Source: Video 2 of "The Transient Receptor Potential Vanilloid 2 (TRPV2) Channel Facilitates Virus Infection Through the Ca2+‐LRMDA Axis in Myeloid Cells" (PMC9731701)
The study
The authors delete the calcium-permeable channel TRPV2 in mouse myeloid cells (Lyz2-Cre; Trpv2 fl/fl), compare these with Trpv2 fl/fl control cells, and test what the channel does during virus infection.

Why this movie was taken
It is one of a pair (Videos 1 and 2) comparing control and knockout bone marrow-derived dendritic cells exposed to SV40 virus. The file has no genotype label; from the order in the text this one is most likely the knockout (Lyz2-Cre; Trpv2 fl/fl), but that is inferred. Live cells at 37 °C, imaged by high-sensitivity structured illumination microscopy. Green: CellMask Green, a plasma membrane stain. Red: SV40 particles carrying near-infrared quantum dots. Red arrows drawn by the authors mark viral particles. Single panel; printed clock from 0 to 30 min, 31 frames, so about 1 min apart. The scale bar is unlabelled (5 µm in the matching figure, probably the same here).

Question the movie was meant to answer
Where are the virus particles relative to the plasma membrane over 30 min in these cells?

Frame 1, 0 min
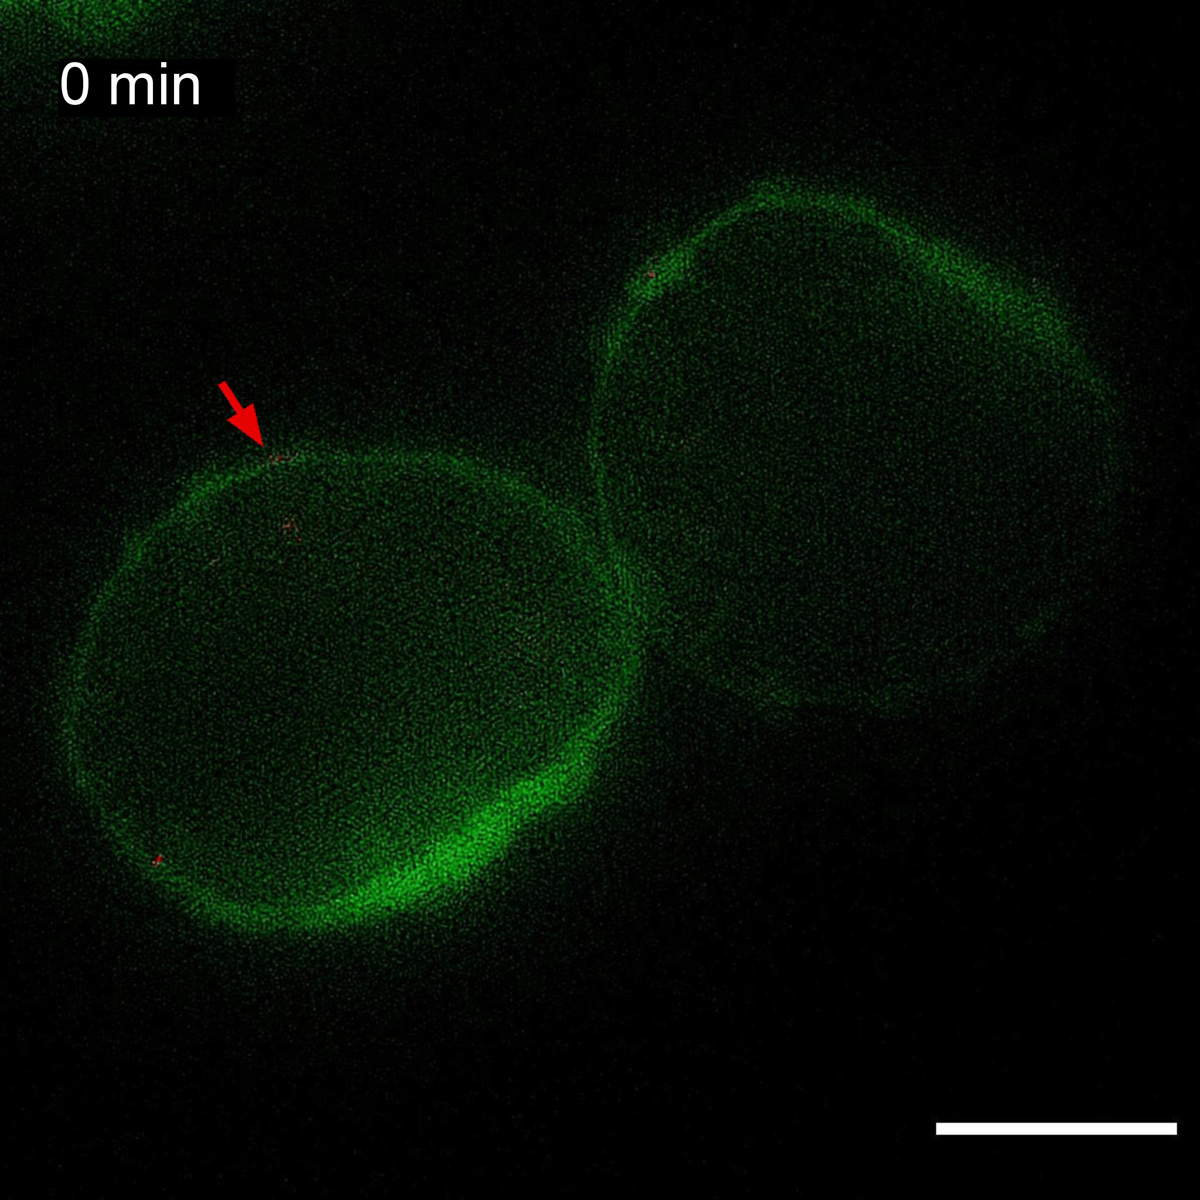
The two touching dendritic cells are at the start of a virus-entry assay, with SV40 already on their surfaces. SV40 is a non-enveloped virus about 45–50 nm across. In other cells its capsid binds the ganglioside GM1, the membrane curves tightly around it, and the resulting vesicle travels through endosomes to the ER before the genome reaches the nucleus. Entry therefore depends on how readily the membrane deforms and pinches inward. TRPV2 admits calcium, which could influence the membrane and its underlying actin cortex. If these are knockout cells, as inferred, the movie tests whether particles still cross without the channel.

Both cells are rounded, roughly 11–12 µm wide if the bar is 5 µm, with CellMask mostly confined to the cell edge and no obvious stained vesicles inside. The stronger staining along one flank of the lower cell probably reflects folded or obliquely sectioned membrane. The arrowed SV40 signal lies on that cell's membrane, another sits near its edge, and a third lies on the neighbour. A fainter signal about 1.5 µm inside the lower cell's outline may be internalised virus, virus on out-of-plane membrane, or noise. Attachment is therefore supported; entry is unresolved.

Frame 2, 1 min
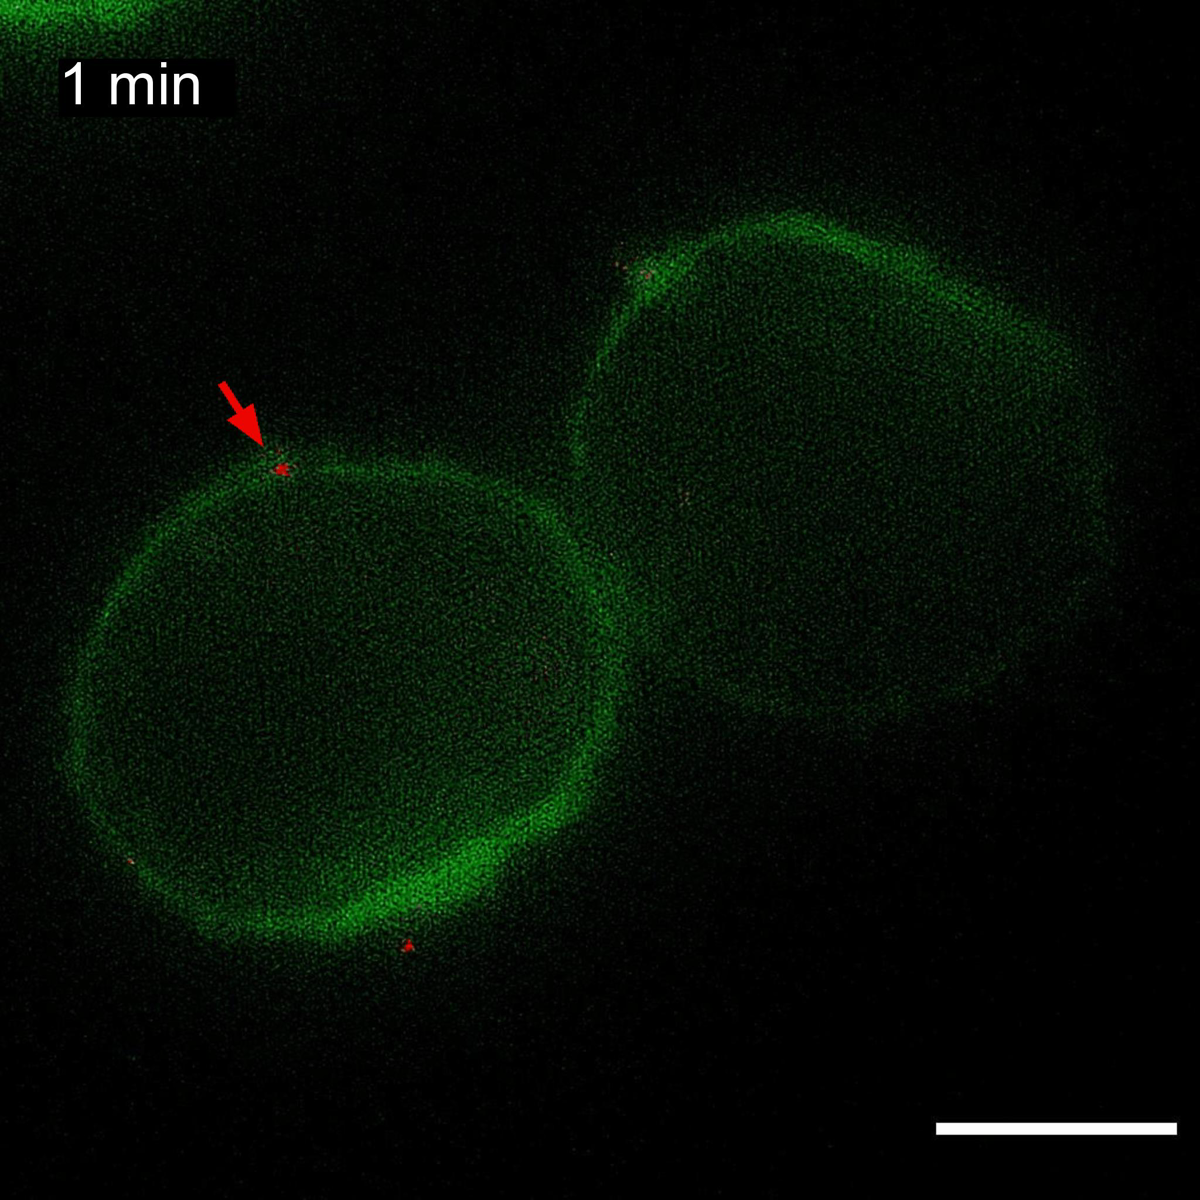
The lower cell is still holding SV40 at its surface, with no sign yet that the arrowed particle has crossed. That particle's signal is now compact and brighter. It sits about 0.25 µm further inward, but the adjacent membrane has retreated by a similar amount, so the virus has probably ridden with the membrane. Brightening could mean that it came into focus, that quantum dots blinked on, or that particles clustered; it does not by itself report wrapping or uptake.

The neighbour's upper edge has drawn in by roughly 0.7 µm while its particle stays at the margin, so these cells are reshaping or shifting through the optical section. The particle on the lower cell's far edge is dimmer and displaced about 0.6 µm, yet remains peripheral. Another has appeared just outside the heavily stained flank, probably unbound or loosely attached.

The faint internal signal noted earlier is gone, weakening its reading as internalised virus, although a vesicle leaving focus remains possible.

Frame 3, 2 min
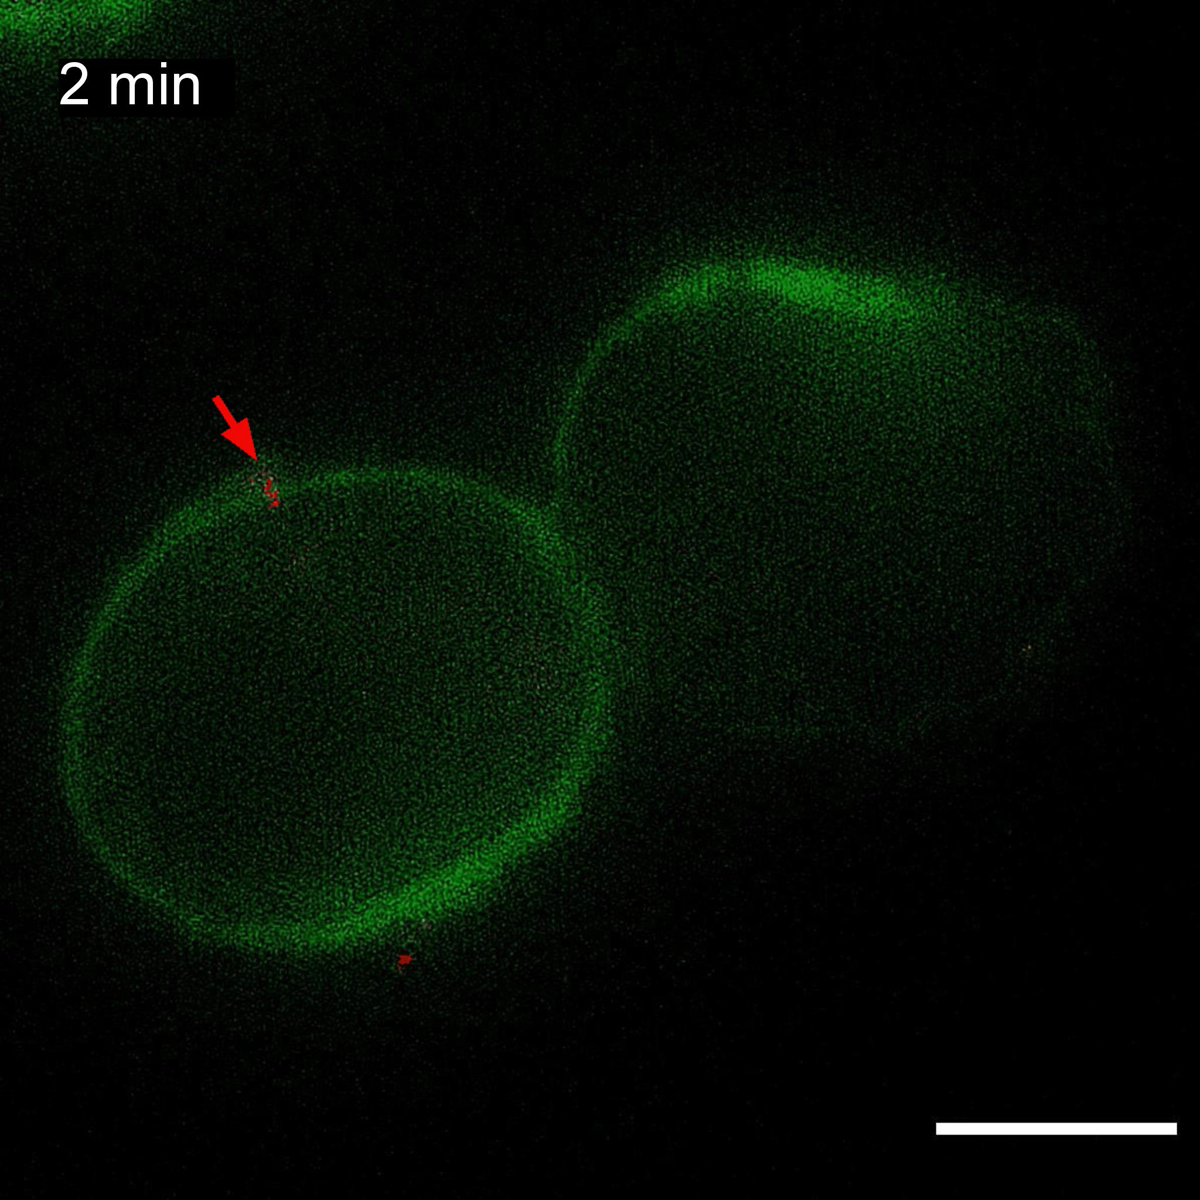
The lower cell still holds the arrowed SV40 at its surface, with no clear crossing. The virus signal has moved about 0.5 µm, but the local membrane has receded by nearly as much, so they still appear to travel together. The signal is now a streak of about 0.6 µm across the membrane band, far longer than one virion. A particle jiggling during acquisition or several virions in a row could explain this; an early membrane pit is possible but not resolved. The faint internal signal is visible again about 1.5 µm below the rim, so its absence at 1 min was probably blinking or defocus.

The particle beyond the heavily stained flank has stayed and shifted about 0.3 µm, roughly with the cell. Free virus would normally diffuse away within a minute, so it is probably tethered to thin, poorly stained membrane or stuck to the substrate, which makes my earlier "unbound" reading less likely. A second, weaker virus signal lies beside it, right at the flank's outer membrane edge, and is probably bound there.

The neighbour changes most: its upper margin drops about 1 µm, its shoulder smooths and staining concentrates at the top, consistent with cortical remodelling or a tilt through the section. Its shoulder virus is no longer visible, probably out of focus, detached or blinking; uptake is not shown.

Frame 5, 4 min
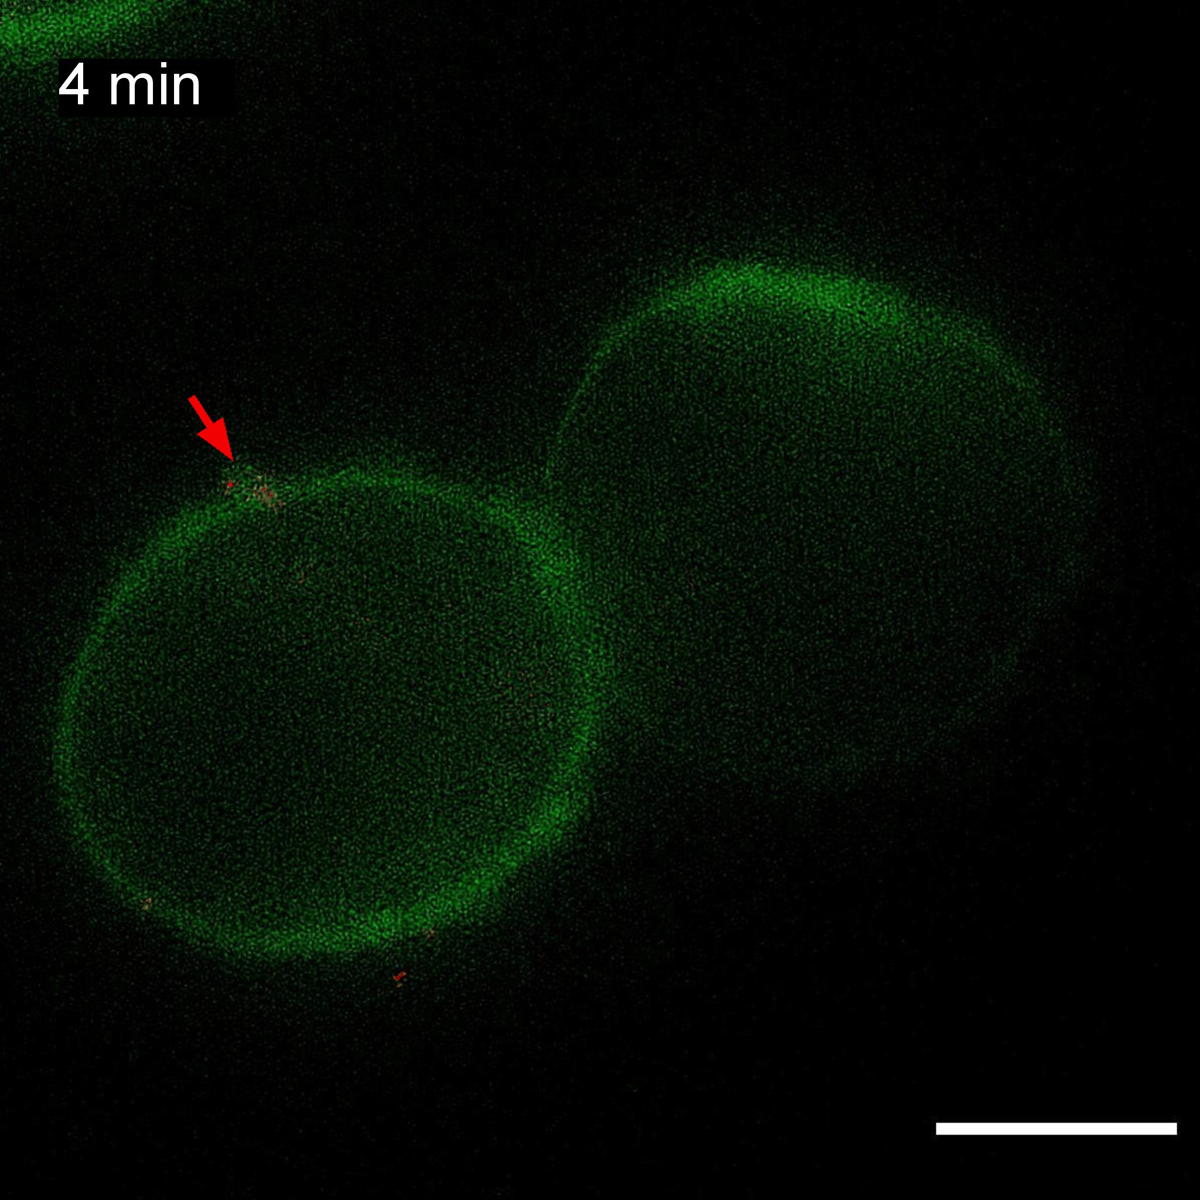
The lower cell keeps the arrowed SV40 on its surface, and the signal now spreads along the membrane instead of inward. The streak contracted by 3 min, then resolved into two clusters about 0.8 µm apart, on or just outside the rim. That weakens the early-pit reading and favours several virions, or one that moved during acquisition. Faint CellMask around them bulges slightly outward, perhaps a small ruffle, but wrapping is not resolved.

The weak signal persists about 1.6–1.8 µm below the membrane through these frames. Internalised virus is possible, as are autofluorescence or virus on membrane above or below the section.

The particle beyond the opposite flank shifts about 0.4 µm outward and stays nearby, still consistent with tethering. Its weaker companion stays at the membrane's outer edge, as expected for bound virus that has not entered.

The neighbour rounds up as its far shoulder draws in about 0.7 µm and its lower edge extends, probably through cortical relaxation or tilt. Its remaining peripheral particle drops from view without visible entry.

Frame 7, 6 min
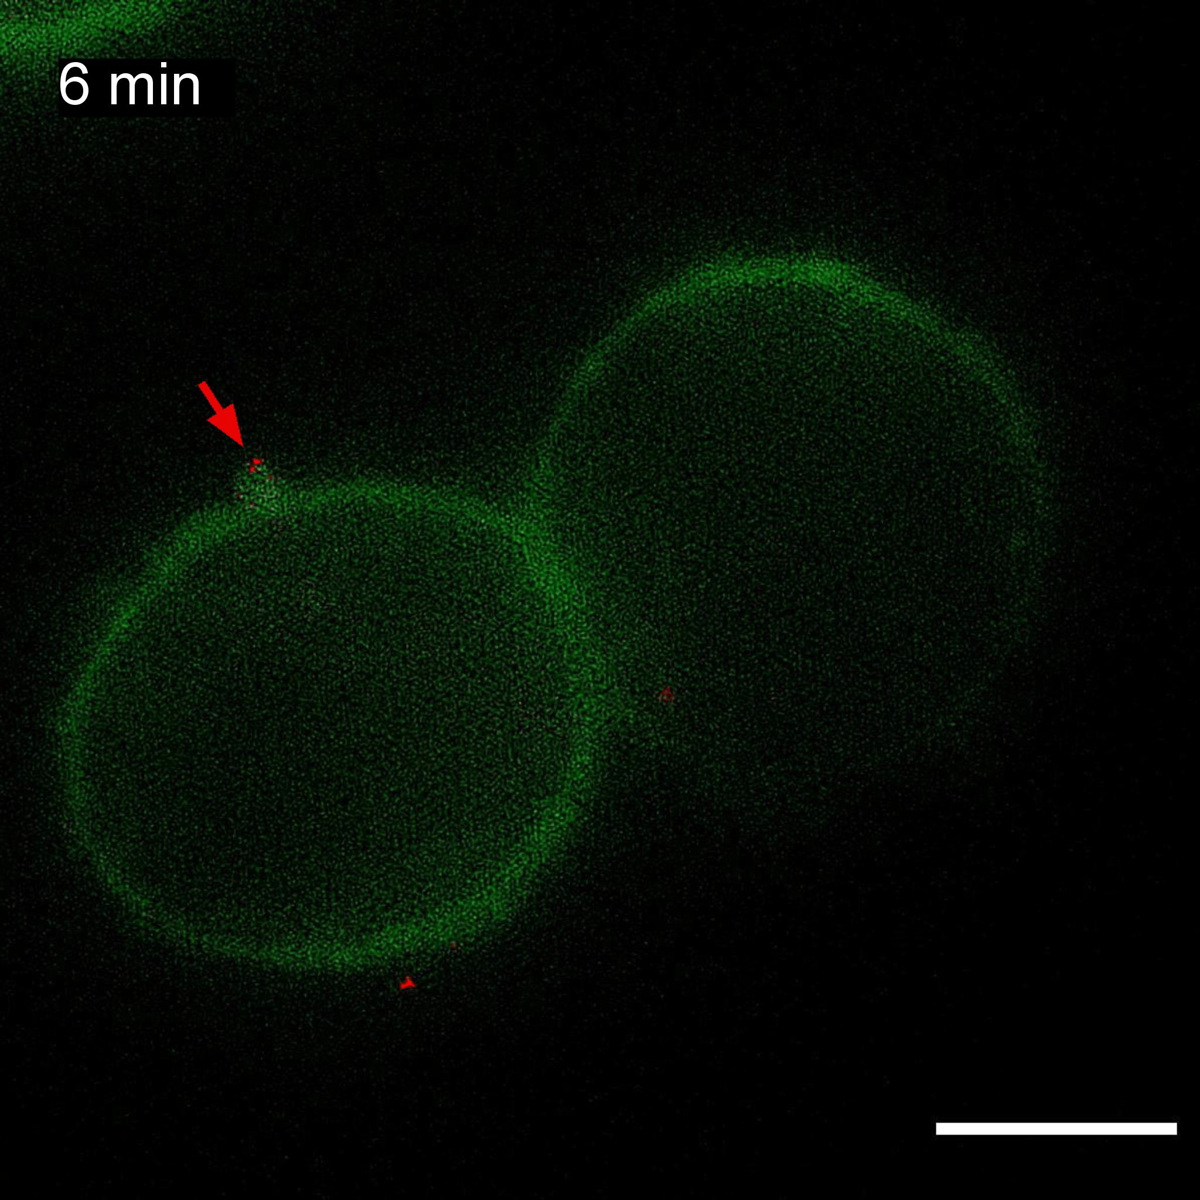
The lower cell now carries the arrowed SV40 on a small membrane-stained projection, so the virus has moved outward rather than inward. By 5 min the outer cluster brightens and lifts slightly, and by 6 min it sits about 0.8 µm beyond the main rim, above a CellMask-positive bump roughly 1 µm wide. Weaker virus signal remains within the bump. This strengthens the ruffle reading, though a short protrusion, a small bleb or an attached membrane fragment would look similar. Such a structure could precede engulfment in a dendritic cell, but no closure or entry is visible.

The particle beyond the opposite flank dims at 5 min and returns at nearly the same place, favouring blinking or focus change over departure, and still fitting tethering. The particle on the lower-left rim disappears without a visible inward path.

The neighbour keeps rounding as its far side draws in. A new virus signal inside its outline, near the contact, has no traced entry and may lie on membrane above or below the section.

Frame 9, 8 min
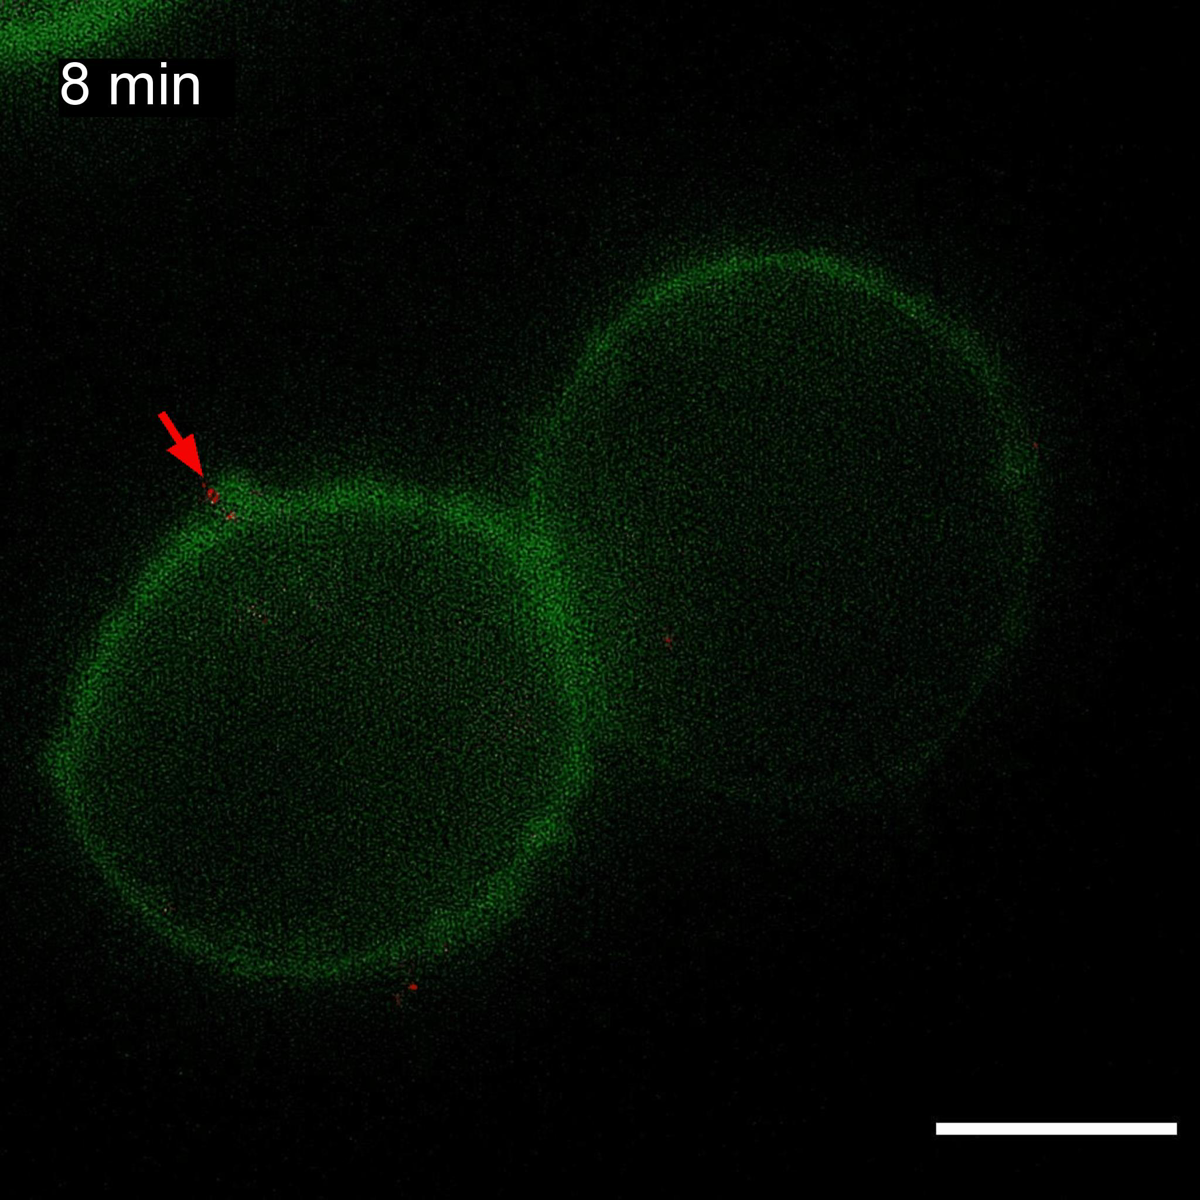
The lower cell keeps the arrowed SV40 outside or on its membrane while the small projection beneath it remodels. At 7 min a second cluster brightens near the projection's base. By 8 min the bump is lower and its CellMask more compact, and the outer cluster has moved about 1 µm from its tip to its side. The inner cluster now overlaps the rim. A ruffle folding back could carry virus toward the cell this way, but virions sliding on mobile membrane or a tilting fold would look the same. Overlap with the rim is not entry.

Small CellMask-rich bumps on both sides of this cell suggest wider cortical activity. The weak internal signal persists about 2 µm below the rim; because it predates these movements, it cannot be the arrowed virus newly internalised. Faint signal returns at the lower-left rim, so that particle's disappearance was probably blinking or defocus.

The neighbour's virus signal shifts about 1 µm within its outline, mostly by 7 min, compatible with vesicle transport or drift on out-of-plane membrane.

